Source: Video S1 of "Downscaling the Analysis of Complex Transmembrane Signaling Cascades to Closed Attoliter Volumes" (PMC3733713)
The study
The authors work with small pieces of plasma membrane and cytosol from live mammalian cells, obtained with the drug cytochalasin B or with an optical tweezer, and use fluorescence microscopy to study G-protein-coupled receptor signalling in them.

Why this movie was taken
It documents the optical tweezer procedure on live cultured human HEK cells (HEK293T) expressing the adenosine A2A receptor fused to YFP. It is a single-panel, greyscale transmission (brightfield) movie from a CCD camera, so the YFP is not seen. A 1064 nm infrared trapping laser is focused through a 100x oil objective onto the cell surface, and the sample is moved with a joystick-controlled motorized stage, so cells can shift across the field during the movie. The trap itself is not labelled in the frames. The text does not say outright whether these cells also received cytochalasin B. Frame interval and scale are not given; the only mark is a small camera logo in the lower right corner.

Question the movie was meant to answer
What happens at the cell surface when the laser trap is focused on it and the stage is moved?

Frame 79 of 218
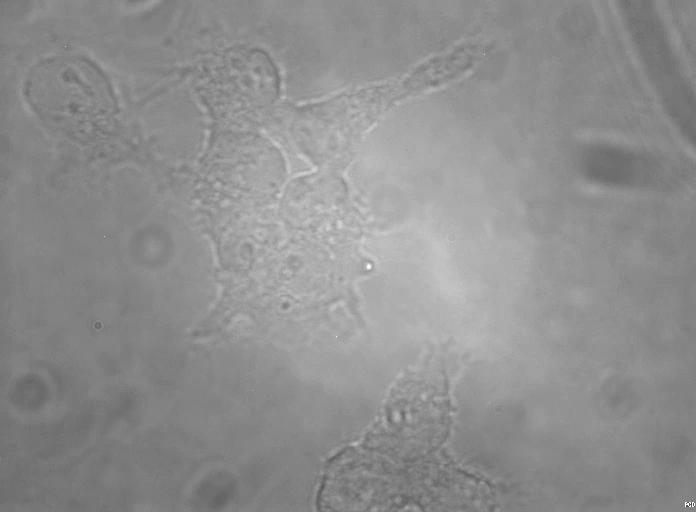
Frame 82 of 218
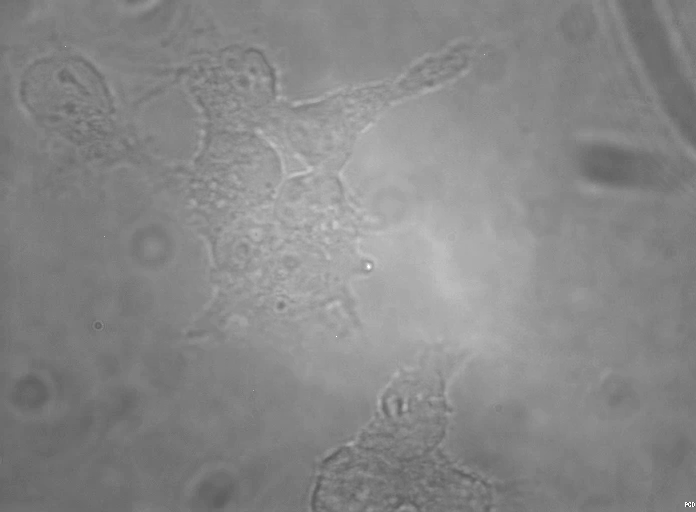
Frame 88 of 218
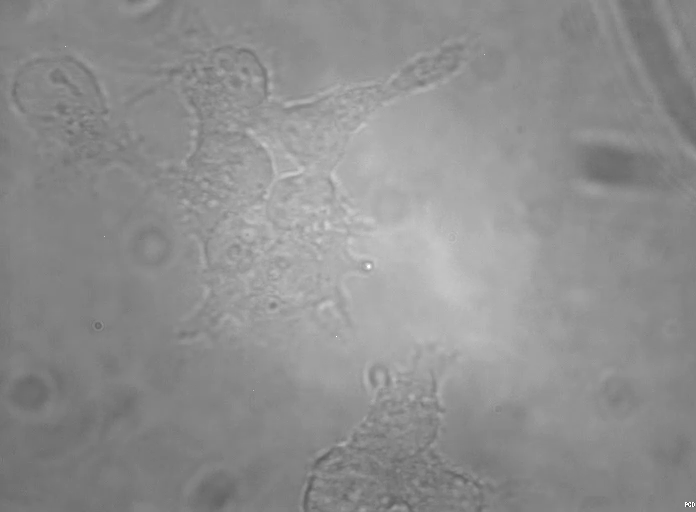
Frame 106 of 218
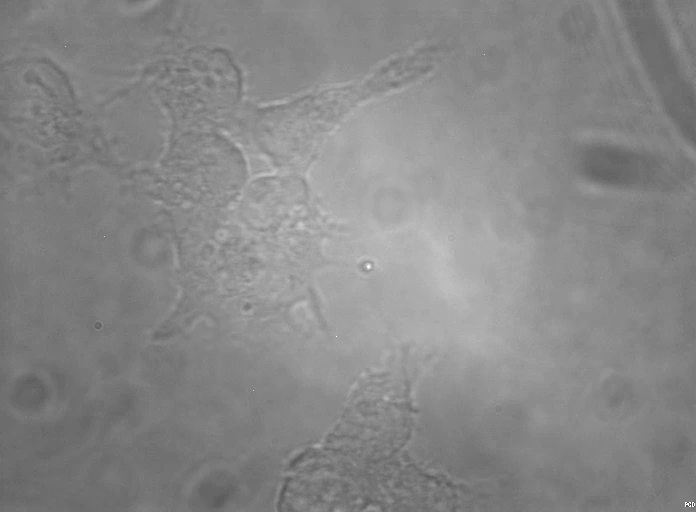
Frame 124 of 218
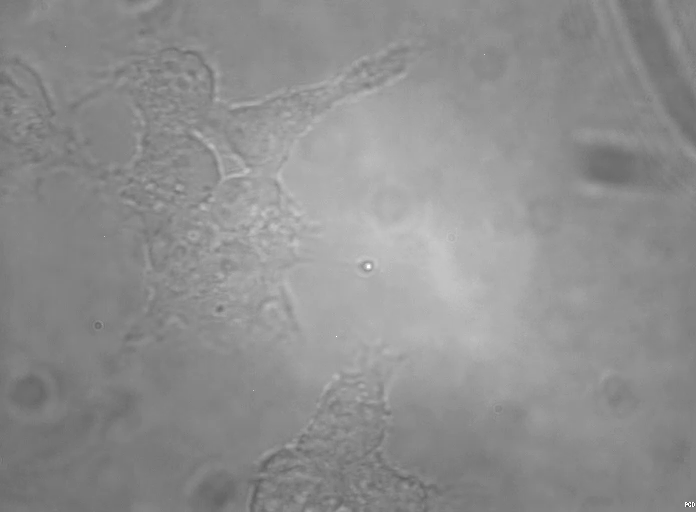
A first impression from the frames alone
A broad conical neck gives way to a thin tether. Seen: the lobe lengthens at frame 82, has concave flanks at frame 88, is still a cone at frame 94, becomes a strand by about frame 100 and a faint line by frame 106, although stage motion is steady. Established: a membrane tube can form when bilayer separates locally from cortical linkers. Inference: this interval may mark that local separation, with cytosol left behind in the terminal packet as the neck closes down. The amount of cytosol taken may therefore be set before about frame 100. A continuous geometric thinning without detachment remains possible.

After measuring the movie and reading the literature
Pulled cell bump narrows to a thin strand
In one filmed pull, a laser-held bump drawn off a human cell narrows from a broad neck to a thin strand without a sudden jump, as expected when a membrane tether forms, but the film cannot show whether the membrane peeled off its internal skeleton.

The tests that would decide whether membrane peels off cortex here - force, labelled actin, cytochalasin controls, a second pull - cannot be run. This is 1 pull in 1 movie, and the mechanism is untested.

What is seen is real. With the stage still, a lobe swells at the trap site, where no bleb is visible at frames 36-40. The cell is then carried away steadily and the lobe lengthens, its flanks turn concave, and a strand remains. Neck width 18-22 pixels behind the trapped spot falls from 34.6 pixels at frame 86 to 13.6 at 94 and 10.2 at 99. Beyond that no width can be given: the same tracer returns 6-10 pixels in most late frames without a detectable strand. The strand does outlast frame 106; its contrast exceeds control strips to about frames 142-148, then equals the empty far side of the spot.

Is there a yield? A step is rejected. An exponential describes frames 86-99 well, but a change of slope at frames 90-91 fits equally well nearer the spot, and worse farther away. So the first reader's refuting condition of smooth decline is roughly met, but a slope change is not excluded. A halving of neck contrast at frames 99-100 coincides with a global brightness step and is not safe evidence.

The best reading is the ordinary passage from cytosol-filled protrusion to membrane tether. HEK cells pulled by a bead do this when membrane separates from cytoskeleton, at 1.81 micrometres on average, or 2.68 with actin disrupted. On an inferred pixel of 0.129 micrometre the possible slope change lies at about 2.1-2.2 micrometres. That is compatible, not proof. The lobe could instead have been a bleb that had already lost its cortex, and tethers of other cells have been found to contain F-actin. Reviews call the transition crossover.

Is packet content fixed before frame 100? The dark ring around the spot shrinks mainly before frame 90, noisily, and drifts down later. This is appearance, mixed with the lobe's shadow, and is weak support only.

The paper states that a nanotube forms and ruptures, leaving a vesicle with cytosol, and Figure 5B draws it; it does not measure the neck in the passages read. Whether these cells received cytochalasin B is not stated. What is left as new is a single neck-narrowing curve for a bead-free pull.

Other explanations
1. Continuous thinning with cortex or F-actin still in the strand. For: no step, smooth exponential adequate; F-actin was found within bead-pulled tethers of other cells (PMC3701085). Against: nothing decisive; a slope change at frames 90-91 is not excluded, and detachment could also look smooth. About 0.4, overlapping with the main reading.
2. The lobe was a bleb already detached from cortex (spontaneous, laser- or cytochalasin-induced), so nothing detaches in 82-106. For: Methods mention blebbing cells with protrusions 'either drawn by the optical tweezer or formed under influence of cytochalasin B'; the lobe swells at the trap with the stage still. Against: no bleb at that site at frames 36-40, which argues only against a pre-formed one. About 0.25.
3. Focus or codec artefact for the whole narrowing. Against: spot profile stable over 84-165, cell texture steady over 92-109, narrowing already complete to about 10 px before the 99-100 brightness step. About 0.03; it may explain the depth drop and apparent gap at 100-104.
4. Strand broken by frame 100. Against: contrast above all control strips in 100-148. About 0.03. When it finally breaks is not visible.

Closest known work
Nearest, opened in passages: PMC3579816. HEK cells pulled by a trapped bead form a protrusion until a sudden force drop, defined as membrane separating from cytoskeleton, at 1.81+/-0.38 micrometres, 2.68+/-0.36 after actin disruption. Same: HEK, trap, protrusion first. Differs: bead, force, controls.
PMC8230032 (opened in passages): the protrusion-to-tether 'crossover' in neutrophils, believed to be membrane detaching from cytoskeleton. Same: the proposed mechanism. Differs: cell and methods.
PMC3701085 (opened in passages): trap-pulled tethers of neurons and microglia contain F-actin. Differs: bead, cells.
PMC3733713 (source, opened): nanotube and cytosol-containing vesicle.
Left as new: only a neck-width curve for one bead-free pull.

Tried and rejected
Withdrawn: 'width stays at a floor of 10 px' (tracer default); 'strand visible to 149-156' (equals the far-side control); 'smooth decay clearly beats a kink' (a broken stick ties at one distance); 'ring area falls steadily 155-117-92' (frame 68 is 113). Tracking by a cell foot slid and was dropped; single-column rim detection was unstable; phase correlation failed on a library argument. Laser glint as the whole spot: a faint mark is at the trap site at frame 20 without cell contact, but Figure 5G shows packet fluorescence; partial glint is possible. Searches found no paper measuring neck closure in bead-free trap biopsy; they cover open titles and abstracts only.

